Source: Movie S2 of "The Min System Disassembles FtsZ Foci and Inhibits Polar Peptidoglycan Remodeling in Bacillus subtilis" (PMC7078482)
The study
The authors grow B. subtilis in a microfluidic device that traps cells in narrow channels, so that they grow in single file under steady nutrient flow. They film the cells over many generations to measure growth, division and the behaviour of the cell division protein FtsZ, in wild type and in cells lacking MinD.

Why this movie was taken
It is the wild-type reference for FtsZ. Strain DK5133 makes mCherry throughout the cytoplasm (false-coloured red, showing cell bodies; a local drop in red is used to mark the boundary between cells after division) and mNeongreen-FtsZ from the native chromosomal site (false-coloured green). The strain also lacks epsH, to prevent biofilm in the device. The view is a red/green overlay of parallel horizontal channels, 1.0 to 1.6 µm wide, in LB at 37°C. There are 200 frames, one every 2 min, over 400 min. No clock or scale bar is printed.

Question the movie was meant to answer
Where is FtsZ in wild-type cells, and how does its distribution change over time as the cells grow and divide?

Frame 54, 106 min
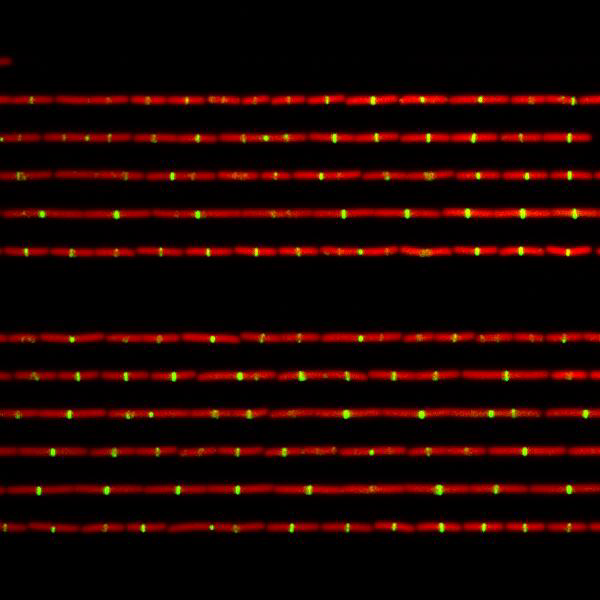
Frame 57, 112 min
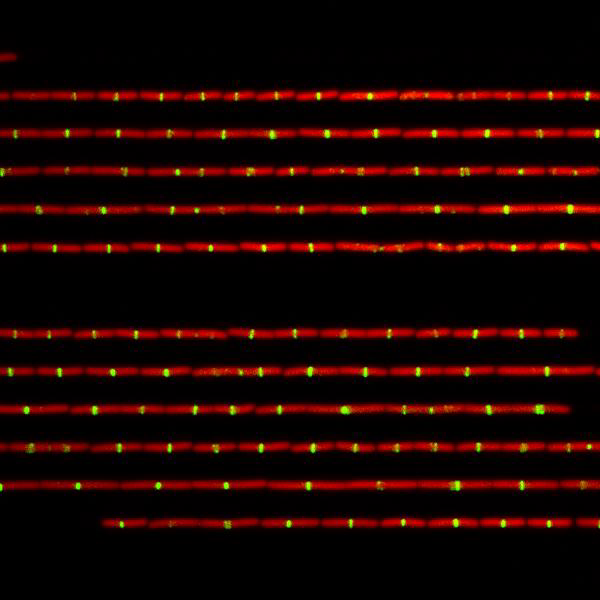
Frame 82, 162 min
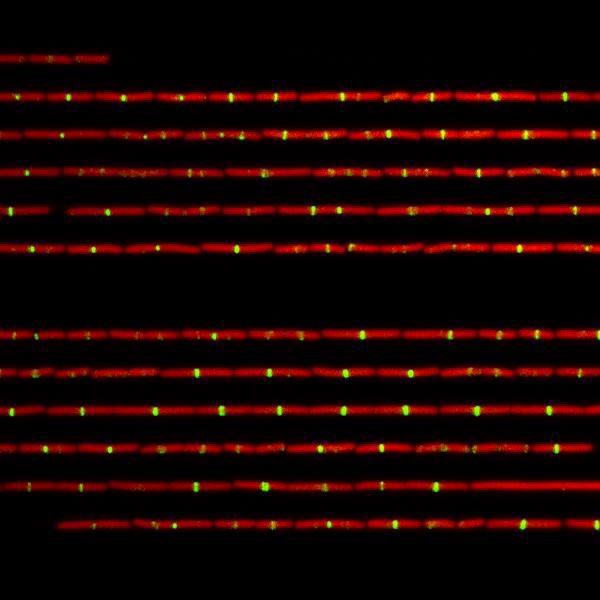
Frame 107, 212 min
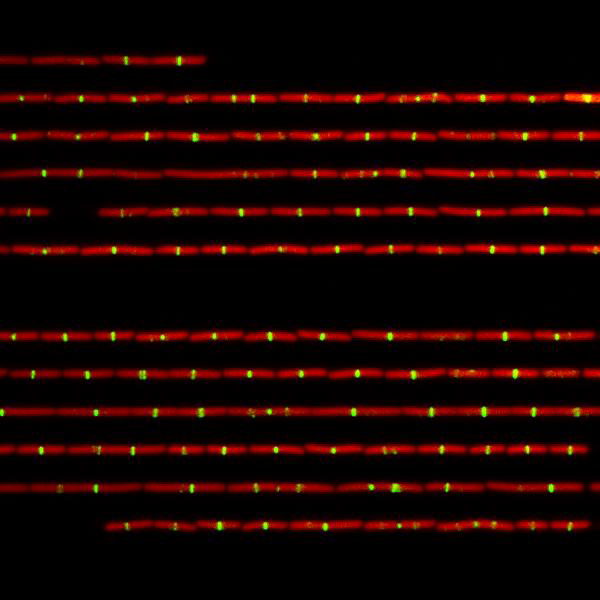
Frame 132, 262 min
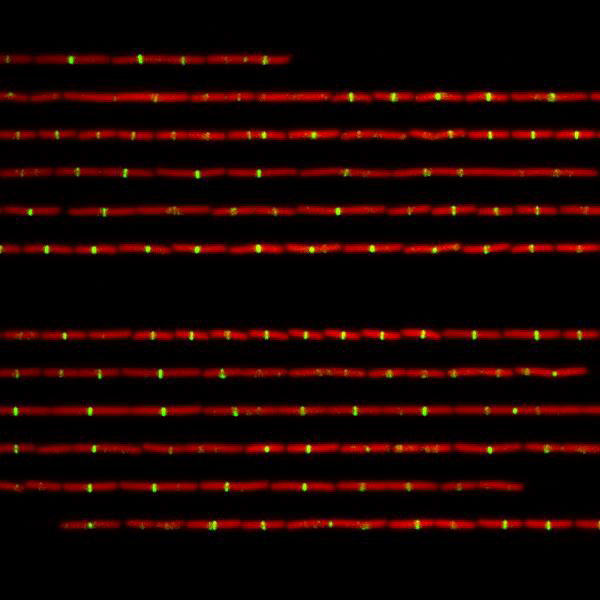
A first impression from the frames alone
A recurring stalled state: the FtsZ ring is lost, mCherry rises, the cell elongates little or without septa, and several such cells lyse. Seen: several cells hold only diffuse or weak FtsZ, become clearly brighter in mCherry than their neighbours and fail to build a mature ring. Some then lose all mCherry in place within one 2-min step. In two cases faint FtsZ remnants outlast the soluble marker (faint residue is visible in the eleventh-row gap at 284 min). Two of the lysing cells are sisters. In some cells ring failure comes first by tens of minutes; in the 274-286 min cell, ring scattering and brightening come only minutes before loss. Known: SOS induction in B. subtilis blocks division through YneA and can induce prophages that lyse the host. Inference: this may be one route from ring loss to stalled dilution to lysis (DNA damage or prophage) occurring spontaneously in an unstressed reference movie. Primary wall failure or light damage would look similar. The order of ring loss, brightening and lysis is the informative part.

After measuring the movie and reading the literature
Two routes to sudden cell bursting in Bacillus
Four bacteria burst in a routine recording: three had nearly stopped lengthening while their red protein kept accumulating, whereas one, like a single cell in a mutant movie, grew normally until it abruptly shrank, lost its division ring and burst within minutes.

No reporter in these movies can identify the cause, and the ring-loss part of the first reader's prediction failed its test: of 36 ten-minute windows with a weak ring, 34 showed no slow growth. What follows rests on four lysing cells here and one in the minD movie.

All four lyses are real. Cytoplasmic mCherry disappears between two frames while neighbours stay in place. The first reader joined these cells, with other bright cells, into one sequence of ring loss, stall, brightening and bursting. The pixels show two preludes.

In three of four (row 12, two of them sisters), elongation falls from 0.012-0.018 to 0.003-0.005 per minute, while total mCherry still rises 0.014-0.018 per minute and width barely changes, so concentration climbs 36-66% above neighbours. Among 547 windows from all channels, median elongation is 0.0193 and the first percentile 0.0110; just three windows are below 0.007, and all three belong to lysing cells (two slow cells and the abrupt one at its shrinkage). mCherry gain also drops, to perhaps 55-70% of normal, and its excess over elongation is only at the upper tail of controls in two cells. So elongation fails more than accumulation, but synthesis is not untouched.

Ring behaviour varies. One cell lacks a ring for almost an hour and doubles in length without dividing. The sisters keep scattered, re-forming FtsZ, one with a near-ring a frame before bursting. Rings normally take about 15 minutes to build, so scatter in the sisters means little.

In the fourth cell (row 11), growth and ring are normal until one 2-min step. It shortens 13% at unchanged total mCherry, FtsZ disperses, and it empties three frames later, leaving a brief green ghost. One minD cell matches: three rings vanish as it shortens from 131 to 117 px and brightens, and it empties three frames later, though its total green signal rose rather than staying constant. Here ring loss goes with the lethal event. Permeabilisation is inferred.

Examples in rows 8, 10 and 11 leave the field, so 'non-lysing' is unsupported; one bright row 6 cell is alive at the end. Prophage or plasmid-driven death, wall failure, neighbour effects and late light stress all remain open: events are confined to two adjacent channels after 280 min. S1 and S3 duplicate S2 and S4, so replication is thin.

Figures 1-6 and S2 and the searched text do not report these cells. The nearest opened paper, PMC5589764, already covers sporadic PBSX death; the timing of growth, mCherry and FtsZ is what is left as new.

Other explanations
1. Primary wall-synthesis or autolysin failure, about 0.35 for the slow route. For: elongation falls more than mCherry gain. Against: does not explain D's near-hour without a ring.
2. Lysis spread by released endolysin or local damage, about 0.3 as a contributor. For: B, C and D are contiguous in row 12 within 84 min; all four lie in two adjacent channels; a check reports neighbour effects. Against: other flanking cells grow on; C was slowing before B lysed.
3. Light stress or channel confinement, about 0.25 as a contributor. For: all four lyse at 282-376 min; paper notes adaptation to illumination. Against: other rows share the light. Untested.
4. Inherited damage. B and C are sisters; D's mother was their left neighbour; deeper ancestry untraced. B, C and D may not be independent events.
5. Focus or slide-out artefact, below 0.05: neighbours stay sharp, ghosts remain after A and D, and true sliding (row 5) was told apart.
6. Ordinary ring timing. Medial delay plus maturation is about 15 min (histograms a check, wild-type delay at most about 20 min), so scatter in B and C is weakly diagnostic; D's about 56 min is outside it.
7. One process at two speeds rather than two routes, about 0.3. With 4 events it is not excluded.

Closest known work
PMC5589764 (opened): PBSX holin-endolysin kills a subpopulation of B. subtilis; late promoter on in about 2.5% of wild-type cells in LB; released endolysin affects neighbours. Same: sporadic single-cell death by wall or membrane failure. Left as new: FtsZ, elongation and mCherry timing before lysis, absent from the passages read.
PMC6751061, PMC10601692 (abstracts only): pBS32 SigN causes DNA-damage-induced death in 3610. Same background; not tied to these cells.
PMC13729185 (abstract only): ytr operon controls growth arrest and lysis in subpopulations. Same theme, mutant cells.
PMC3961180 (abstract only): lambda Kil blocks FtsZ rings in E. coli. Other organism.
FtsZ dispersal on loss of membrane potential is a lead from memory; a check did not return it.

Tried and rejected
S1 as a repeat: same recording. Row 5 gaps: sliding. Row 4 gaps: cells flushed out. First trackers mis-tracked C, E and G; no lengths from them are used. First control invalid for rings because cells were split at septa; replaced by a check, where D slopes cut off in a check were also recovered. Gap finder found A-D and the S4 cell but also many edge and sliding gaps; not a lysis count. 'Near-normal protein synthesis' in my first draft was too strong and is withdrawn. A check counts windows, not distinct cells, and few cells recur as independent; B gave no qualifying slow window there, so its slowing rests on the anchored trace. Ancestry of B, C and D untraced.

